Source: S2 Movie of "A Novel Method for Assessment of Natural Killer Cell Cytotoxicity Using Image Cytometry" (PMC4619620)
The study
The authors compare two ways of measuring how well human natural killer (NK) cells kill tumour cells in culture. One reads the fluorescent dye calcein in the supernatant; the other images and counts fluorescent target cells directly.

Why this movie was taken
It follows individual target cells during the kind of encounter on which the dye-release assay relies. K562 cells (a human chronic myelogenous leukaemia line, grown in suspension) were loaded with calcein (green) and seeded together with human NK cells at 10 NK cells per target in a four-chambered Hi-Q4 dish. The NK cells are not described as dye-loaded. Each frame is a bright-field and green fluorescence overlay from a Nikon BioStation, a single panel cropped from a larger field. The methods give one image every 4-6 min and the caption gives a duration of 4 h; the exact interval between the frames of this file is uncertain. No clock or scale bar is visible in the frames seen.

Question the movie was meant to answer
What happens over time to the calcein-loaded target cells, and to the dye in them, in the presence of NK cells?

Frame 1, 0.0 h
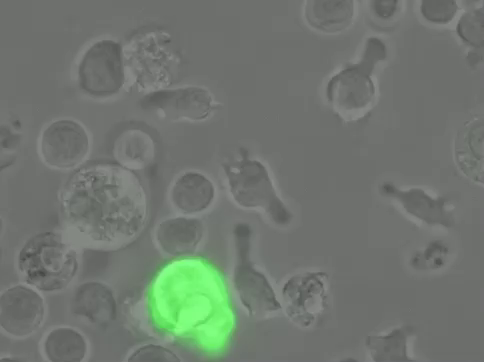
Human NK cells are surrounding a K562 leukaemia cell that still holds its dye. Calcein is trapped in the cytoplasm after esterases free it from its permeable precursor, so the bright signal reports that this target's plasma membrane is intact. K562 cells carry almost no MHC class I, the ligand that normally restrains NK cells. In other work, an NK cell that binds such a target forms a synapse and releases perforin and granzymes, which breach the membrane and trigger apoptosis. The movie asks when and how the dye leaves: abruptly through a ruptured membrane, slowly, or in cell fragments.

The smaller unlabelled cells are probably NK cells. Some are round and resting, while others are crawling, with a broad front and a narrow trailing uropod, the shape of a migrating lymphocyte. Several lie beside or against the labelled target, but contact alone does not show a killing synapse. The target is not a smooth sphere: a dye-filled lobe bulges from one side, which could be a bleb, a normal protrusion or a second labelled cell pressed against it. The large, granular unlabelled cell nearby has a target's size and may be a K562 cell that has already died and lost its calcein, though its history is unseen.

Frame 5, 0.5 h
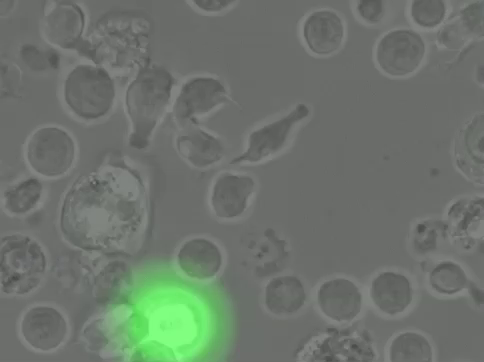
The target still holds its calcein after half an hour among NK cells, so its membrane has not been breached enough to empty it. The side lobe is gone by 0.1 h, leaving a rounder cell. With no second labelled cell left behind, the lobe was probably a protrusion or bleb that was pulled back or turned out of view. A round unlabelled neighbour, probably an NK cell, stays against the target until about 0.3 h. By 0.4 h the target has shifted away with its dye intact, so that contact did not cause rapid lysis, though it may have delivered a slower apoptotic signal.

At 0.5 h a wide glow surrounds the target, most likely because it has lifted out of focus. Leaked calcein would disperse into the medium rather than hold a halo. Pale, crumpled material now abuts it, but its faint signal could be glare.

Elsewhere, probable NK cells keep crawling and changing shape, consistent with searching. The large unlabelled cell's interior is clearing in patches, supporting but not proving that it is dying or dead.

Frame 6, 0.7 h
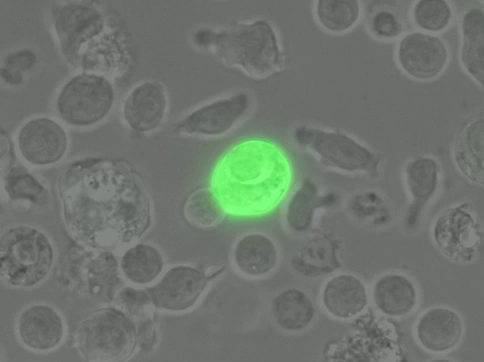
A calcein-filled target, its plasma membrane still intact enough to hold the dye, now sits about two of its own widths from the previous position. K562 cells do not crawl well, so the out-of-focus cell probably floated free and resettled. A round, unlabelled cell lies near the old site, but it is clearly narrower than the target, and no emptied cell of the target's size has been left behind. A new target replacing one that emptied is therefore unlikely, though not excluded. If it is the same cell, its sharp edge without the wide glow supports defocus over leakage.

The labelled cell shows a rounded inner compartment edged by brighter cytoplasm, perhaps its nucleus, a large vacuole or an overlapping cell. A pale sphere abuts it with little dye. A bleb open to the cytoplasm should fill with calcein, so this is more likely a sealed-off bleb or a separate, perhaps dying, cell.

Polarised probable NK cells have moved nearby, and one lies close against the target, but no lytic hit is visible yet.

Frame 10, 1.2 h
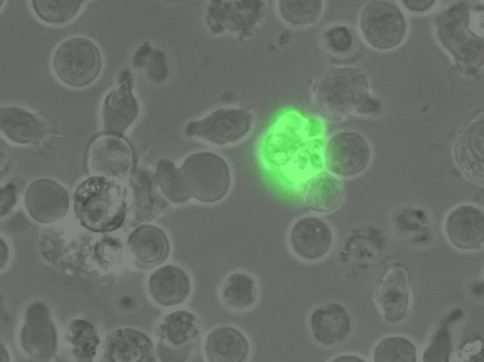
The labelled target has begun to break down in shape without emptying its dye, which looks more like apoptosis than outright lysis. The smooth cell became lobed within one frame, by 0.8 h, with a small calcein-filled bleb and a ragged edge on the side where unlabelled cells, probably NK cells, press against it. By 1.1 h the lobes had drawn together into a compact, knobbly body riddled with dimmer spaces, and two round cells stay attached at 1.2 h. In other work, granzyme-activated caspases drive cortical actomyosin contraction, which produces such blebs; a slow hit from these or earlier contacts is probable, but none was seen. Bright calcein means no complete rupture, though saturation could hide partial loss.

The inner compartment enlarged to about the size of a neighbouring cell at 0.8-0.9 h, making an overlying or engulfed cell plausible alongside a nucleus or vacuole. Meanwhile, the large granular unlabelled cell persists to 1.1 h, then leaves a smaller dense body and debris, probably having collapsed.

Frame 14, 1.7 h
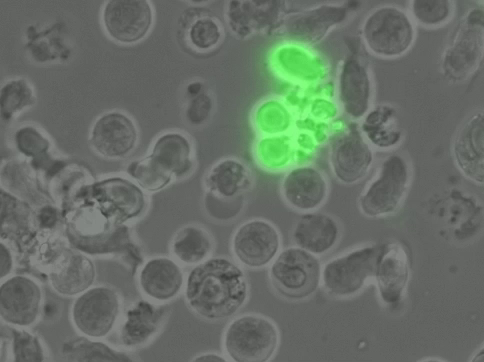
The target is now breaking into separate pieces that keep their calcein, as expected of apoptosis and not of a single rupture that empties the cell. The compact body had opened into several rounded lobes by 1.3 h. Two stay nearly fixed on the free side, while the side facing unlabelled, probable NK cells becomes a cluster of small vesicles by 1.5-1.6 h. An oval body rounds out beyond them by 1.6 h and is moving away by 1.7 h.

In other work, caspase cleavage of ROCK1 drives the forceful contraction and blebbing of dying cells (PMC8087448), and membrane-sealed apoptotic bodies would explain how the dye is retained here. At 1.3 h all the lobes fitted inside an outline no larger than the intact cell, and no other labelled body was in view, so they are most simply parts of one target. Each of the two round lobes is about half the intact target's width, or roughly a tenth of its volume if spherical. They are nearly the size of neighbouring cells, but their own fluorescence is rounded too, which argues against NK cells merely overlapping the signal. Saturation could hide partial leakage, and the "dimmer spaces" noted at 1.2 h may have been dense fragments rather than dye-poor gaps. A supernatant assay would miss whatever dye these pieces retain.

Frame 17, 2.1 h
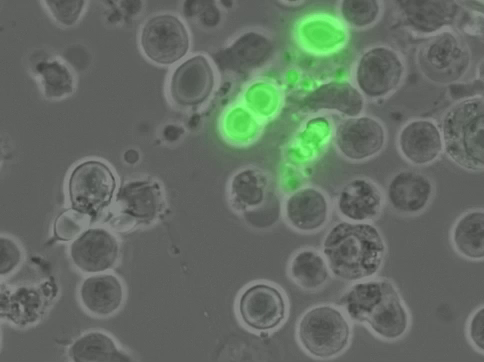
The target's apoptotic remains are coming apart into independent bodies, and the largest still hold their calcein more than an hour after lobing began. The oval body separates further from the rest by 1.9 h, while the two round lobes turn and shift together, leaving their round, unlabelled neighbour by 2.1 h. That pair stays evenly bright once clear of other cells, so these lobes are dye-filled, membrane-sealed bodies and not NK cells overlapping the signal. Both are about half as wide as the original target, too small for a second intact one.

The small vesicles string out between these bodies, and by 2.1 h they are fewer, with some dimmer. Some may be losing dye as their membranes fail, but scattering, thinness or defocus could also explain this. An elongated, unlabelled cell, probably a crawling NK cell, now lies in the gap and may have pushed fragments apart. Dye loss is therefore piecemeal at most, and counting bright objects could mistake one dead target for several live ones.

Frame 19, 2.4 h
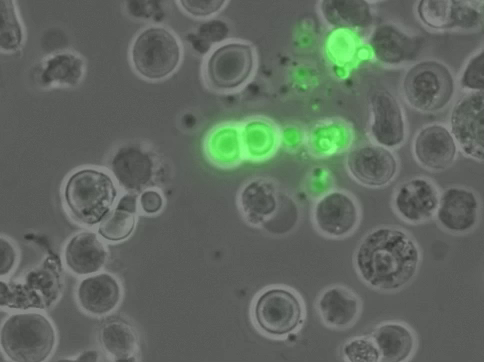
The oval calcein-filled body is now going through its own round of blebbing. It was smooth at 2.1 h. By 2.3 h an unlabelled round cell, probably an NK cell, abuts it, and a dimmer, frothy mass projects from its far side. By 2.4 h it is a compact, bright body with several small dye-filled blebs. Renewed actomyosin contraction in an apoptotic body is the simplest reading, because this piece emerged from the fragmenting target and is only about half the intact cell's width, roughly a fifth of its volume or less. A shrunken second cell cannot be ruled out. Contact fits a hit but does not show one, and the body's bright core argues against complete lysis.

The small vesicles look different: bright beads at 2.3 h give way to faint, granular patches among unlabelled specks at 2.4 h. Some may have lost calcein as their membranes failed, though defocus or drift could contribute. The paired lobes stay smooth and bright, flattened against each other, while the cluster beside them stays labelled but lumpy. Dye retention therefore varies from fragment to fragment, with the larger bodies holding it best.

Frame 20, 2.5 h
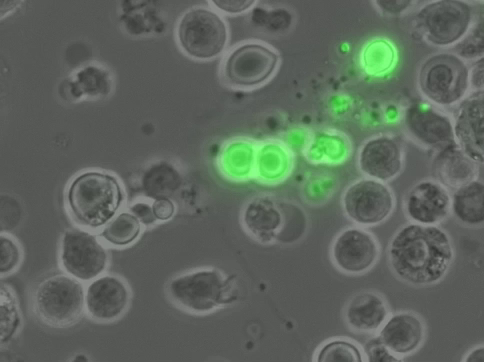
The blebbing body has rounded up within one frame while keeping its calcein, so this burst of blebbing did not end in lysis. It is now a smooth, bright sphere clear of the unlabelled cells that had touched it. Small dye-filled beads lie free nearby, so some blebs were probably pinched off as sealed vesicles, while others may have been pulled back as actomyosin relaxed. The sphere is smaller than most neighbouring cells and about half as wide as the original target, which fits a large apoptotic body far better than a whole K562 cell.

The granular patches are as bright as at 2.4 h or brighter, which weakens my earlier suggestion that they may have lost dye; defocus explains some of that dimming. The paired lobes are unchanged, and the cluster beside them is gathered around one larger rounded lobe.

One bright bead lies on or over an elongated unlabelled cell, but overlap alone does not show uptake. Elsewhere, a teardrop-shaped cell with a ruffled end, probably a motile NK cell, has appeared.

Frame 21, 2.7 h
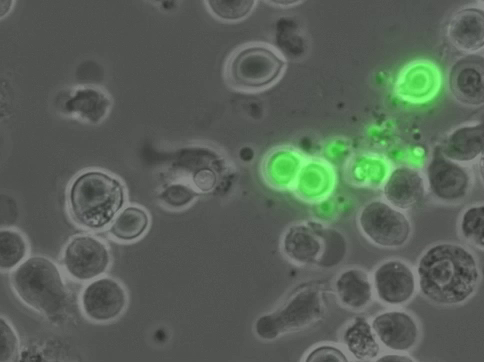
The larger calcein-filled bodies still hold their dye, so the target material remains fragmented but not emptied. The body that rounded up at 2.5 h looks about a tenth to a fifth wider, with a small notch on one side. It may be swelling as its volume control fails, a possible prelude to secondary lysis, but its concentric rings point to a focus change that could exaggerate its width. It is still little more than half the width of the intact target, so a fragment remains the better reading.

The paired lobes pivot together without separating, while a round unlabelled cell now touches the lumpy cluster without emptying it. Nearby unlabelled cells shift the same way as the fragments, so this looks like shared displacement. The bead seen over an elongated cell probably now lies beside it, weakening any case for uptake.

The teardrop-shaped, probable NK cell has crawled about two cell widths, ruffled end first, trailing a knob-like uropod, but it has not reached the labelled bodies.

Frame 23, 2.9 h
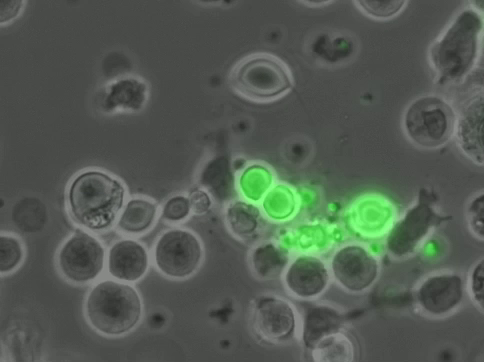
The calcein-filled remains are gathering again but still hold their dye, so nearly three hours in there is no sudden emptying. The large sphere moved back beside the other fragments by 2.8 h, and the paired lobes rotated as a unit. Dead fragments cannot crawl, so currents or crawling neighbours probably carried them. The sphere is little wider than at 2.7 h, so progressive swelling toward lysis is not supported.

The lumpy cluster has spread into a chain of small vesicles above round unlabelled cells, perhaps through further fragmentation or by gathering loose beads. Several beads are now separate, round and bright, as expected of sealed vesicles.

A dark, elongated cell with spiky protrusions, probably a motile NK cell, lies against the sphere at 2.9 h without emptying it. Faint calcein coincides with an unlabelled-looking cell at 2.8 h, then with a thin process nearby at 2.9 h. Fragment uptake, membrane transfer, a nearly emptied target or an out-of-focus fragment could each explain this.

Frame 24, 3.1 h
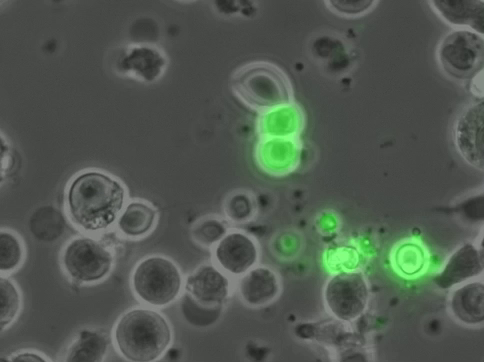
The target's remains have scattered again with most of their calcein still inside, so after three hours disassembly continues without wholesale emptying. The paired lobes have moved more than one cell width as a unit and now touch a lens-shaped unlabelled cell, while the large sphere moved about as far the other way. These diverging paths, with some neighbours hardly moving, argue against one uniform current; crawling cells may have pushed or pulled the pieces, though no such pull is seen. The lobes' persistent, flattened junction suggests adhesion or a membrane bridge. Together they hold only about a fifth of the intact target's volume, too little for two daughter cells, which would share all of it.

The vesicle chain is now a compact, lobed body with loose beads beside it, so its earlier spreading was at least partly rearrangement and not irreversible fragmentation. A dimmer, ringed bead lies apart, either out of focus or partly leaked. The sphere, still near the dark, probable NK cell, is sharper and narrower than at 2.9 h and about as wide as at 2.7 h, so it is not swelling steadily toward lysis.

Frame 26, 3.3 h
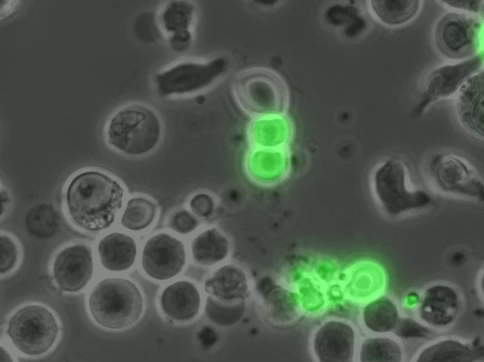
The target's calcein-filled remains have drawn back together without emptying, so dye is still held in membrane-bound pieces after more than three hours. By 3.2 h the sphere and loose beads lie against the lobed cluster, and by 3.3 h they form a tighter clump. Nearby unlabelled cells also regroup, so passive displacement or pushing by crawling cells probably contributes. The sphere's wider outline comes with changing rings, again favouring focus over swelling. One sealed bead sits between the clump and a granular, vacuolated unlabelled cell, with no visible uptake.

The paired lobes and lens-shaped neighbour keep their contact as they shift, suggesting adhesion; that neighbour is not emptying them. Another calcein-bright body enters at the field's edge by 3.2 h beside unlabelled cells. It is probably other target material, but it stays at the edge, well away from the remains followed here, so it does not show that any of these pieces came from a second cell. Dark, elongated or bent cells, probably motile NK cells, arrive nearby, but none visibly delivers a lytic hit.

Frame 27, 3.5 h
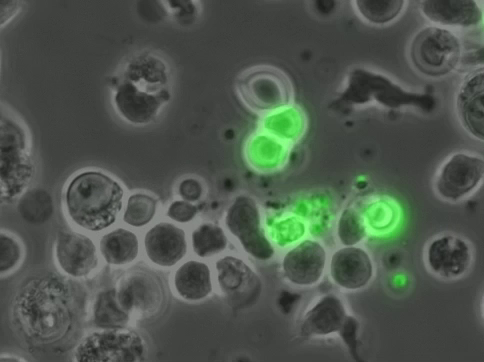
The target's remains are splitting up again while the main pieces keep their calcein, so at 3.5 h there is still no wholesale dye release. The clump seen at 3.3 h has separated. An oval unlabelled cell, probably an NK cell, now sits between the sphere and the rest and may have wedged them apart, although drift could also have opened the gap. The lobed cluster has resolved into one compact, wrinkled, bright body and a looser patch of granular vesicles. That patch is patchy and dimmer, as expected of thin or partly leaked fragments, but focus could contribute.

An elongated unlabelled cell now lies beside the wrinkled body without emptying it. The paired lobes have pivoted around their shared flat junction and still touch the lens-shaped cell, supporting lasting adhesion. A loose bead, probably the one beside the vacuolated cell earlier, now lies clear of it, and that cell shows no calcein, which argues against uptake there.

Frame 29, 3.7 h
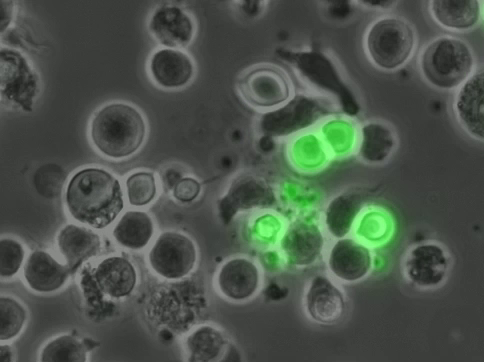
The target's remains keep fragmenting, but the larger bodies still hold their calcein after 3.7 h among NK cells. The wrinkled body divides into a bright cap and smaller pieces at 3.6 h, then becomes a smaller rounded body with a dimmer vesicle beside it. This looks like further breakup into sealed pieces, though some could simply have been stuck together before. The granular patch stays patchy and dim without fading further.

Patchy calcein now overlaps a round unlabelled cell in both later frames. Fragments stuck to its surface are the simplest explanation; uptake or membrane transfer is possible but not shown.

The paired lobes have left the lens-shaped cell, so that contact was not the lasting adhesion I proposed, while their own junction persists. A dark, probable NK cell lies in the new gap and may have wedged them apart. The sphere tapers toward the unlabelled cells touching it, suggesting adhesion, yet this contact has not emptied it.

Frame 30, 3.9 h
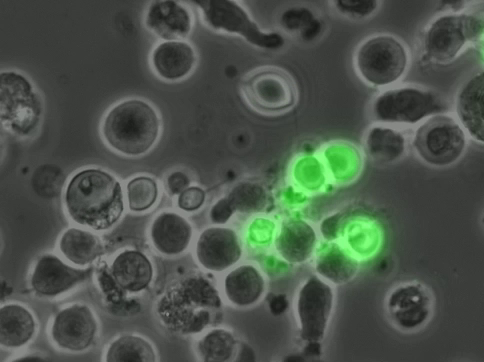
Nearly four hours in, the target's remains are gathering again, and the larger pieces still hold their calcein, so their membranes remain largely sealed. The paired lobes have moved back against the granular patch, which is now more compact but still patchy. The dark, probable NK cells beside the pair have moved off, one apparently crawling away with a long trailing uropod, and both lobes remain smooth, bright and unchanged in width. Those contacts therefore caused no visible lysis, as expected if the lobes are sealed apoptotic bodies rather than targets awaiting a hit.

The sphere has lost its taper and now shows folds or compartments inside. This may be internal breakdown or wrinkling, but overlapping cells and focus could look similar. Faint calcein over the adjoining round, unlabelled cells is more diffuse than before; glare or fragments above or below them explain it at least as well as uptake.

Over the movie, dye is partitioned among pieces more than visibly released, so supernatant calcein could lag behind target death.

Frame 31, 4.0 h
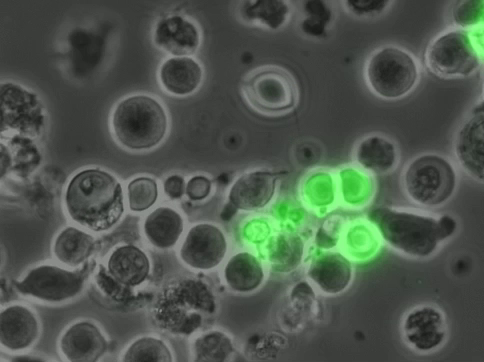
The larger calcein-filled bodies end the four hours still bright, so they have not lysed. The paired lobes have turned together again, their flattened faces still opposed and a small dye-filled bead or bleb beside one. They remain smooth and have hardly changed in width since 1.9 h. Recently divided sister cells would share the whole parent volume, whereas this pair holds only about a fifth of it, so adherent apoptotic bodies are the better explanation.

The sphere has lost its folds and shows smooth concentric rings again, so the internal breakdown I raised at 3.9 h is not supported. A large, dark, probable NK cell now touches it, broad end first with its knob-like uropod pointing away, and the sphere bulges slightly toward the contact. That polarity fits a motile NK cell engaging a target, but no dye loss is visible yet.

A small unlabelled cell against the sphere has become half clear, perhaps through vacuolation or blebbing, so unlabelled cells may be deteriorating too. Small fragments remain labelled around the neighbouring cells, with no clear uptake.

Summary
Human NK cells can kill K562 targets by delivering perforin and granzymes or by engaging death receptors (PMC6092488). Trapped calcein reports whether a target's membrane is sealed. At 0.0 h a large labelled target lies among crawling and round cells, probably mostly NK cells. A labelled cell, probably the same one, stays bright through 0.7 h, becomes lobed with a small bleb at about 0.8 h, and by 1.7 h is an oval body, two round lobes and many small vesicles. This stepwise fragmentation looks apoptotic; caspase activation by NK cells is a likely cause, but neither hit nor caspase was seen. The oval body blebs at 2.4 h and rounds up at 2.5 h. From then to 4.0 h the pieces scatter and regroup, probably moved by drift and crawling cells. The smaller pieces become patchy, while the paired lobes and sphere stay bright. Repeated contacts with probable NK cells cause no visible emptying. The lobes and sphere are each only about half the intact target's width and most simply came from that one cell.

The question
The movie answers partly. The labelled target, if followed correctly, becomes several bodies that carry its dye with them (0.0 versus 1.7 h), and the larger ones remain bright at 2.7, 3.3 and 4.0 h. No sudden, complete dye loss is visible. By contrast, in the paper's companion movie of neuroblastoma cells with NK cells, several targets lose nearly all their calcein between consecutive frames and remain as granular ghosts, so dye release depends on how a target dies. Small fragments here vary in brightness, so partial leakage is possible, but focus, thinness and saturation prevent measurement. Calcein in the supernatant could therefore lag behind death, while counting bright objects could score fragments as live cells. Identity between 0.5 and 0.7 h is probable, not certain, only one target is followed, and there is no NK-free control, death marker or confirmed lytic synapse.

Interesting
1. The paired lobes keep a flat junction and turn as a unit from 1.7 to 4.0 h. Each is about half the target's width, so the two hold roughly a fifth of its volume, and at 1.3 h the lobes still fitted inside an outline no larger than the whole cell. Adherent apoptotic bodies therefore fit better than recently divided sisters. What holds them together is unknown: adhesion and a remaining membrane bridge are both possible. Annexin V, a nuclear label and photobleaching one lobe to see whether dye flows across would distinguish them.

2. Larger pieces seem to hold calcein better than small vesicles. Small fragments may lose membrane integrity sooner, or simply contain less dye. My confidence is low to moderate. Unsaturated z-stacks with an impermeant DNA dye and a membrane marker, alongside supernatant calcein, would test this.

3. Some unlabelled cells also look damaged. The large granular cell is gone by 1.2 h, and emptied neuroblastoma targets in the companion movie look similarly granular. A smaller granular cell carries a smooth, pale crescent in most frames from 0.9 to 3.3 h; the two move together, so a balloon-like bleb is more likely than a chance overlap. These could be emptied K562 cells or dying NK cells. Damage is likely, identity unknown. CD56 labelling, a permanent target label, a viability dye and NK-only controls would help.

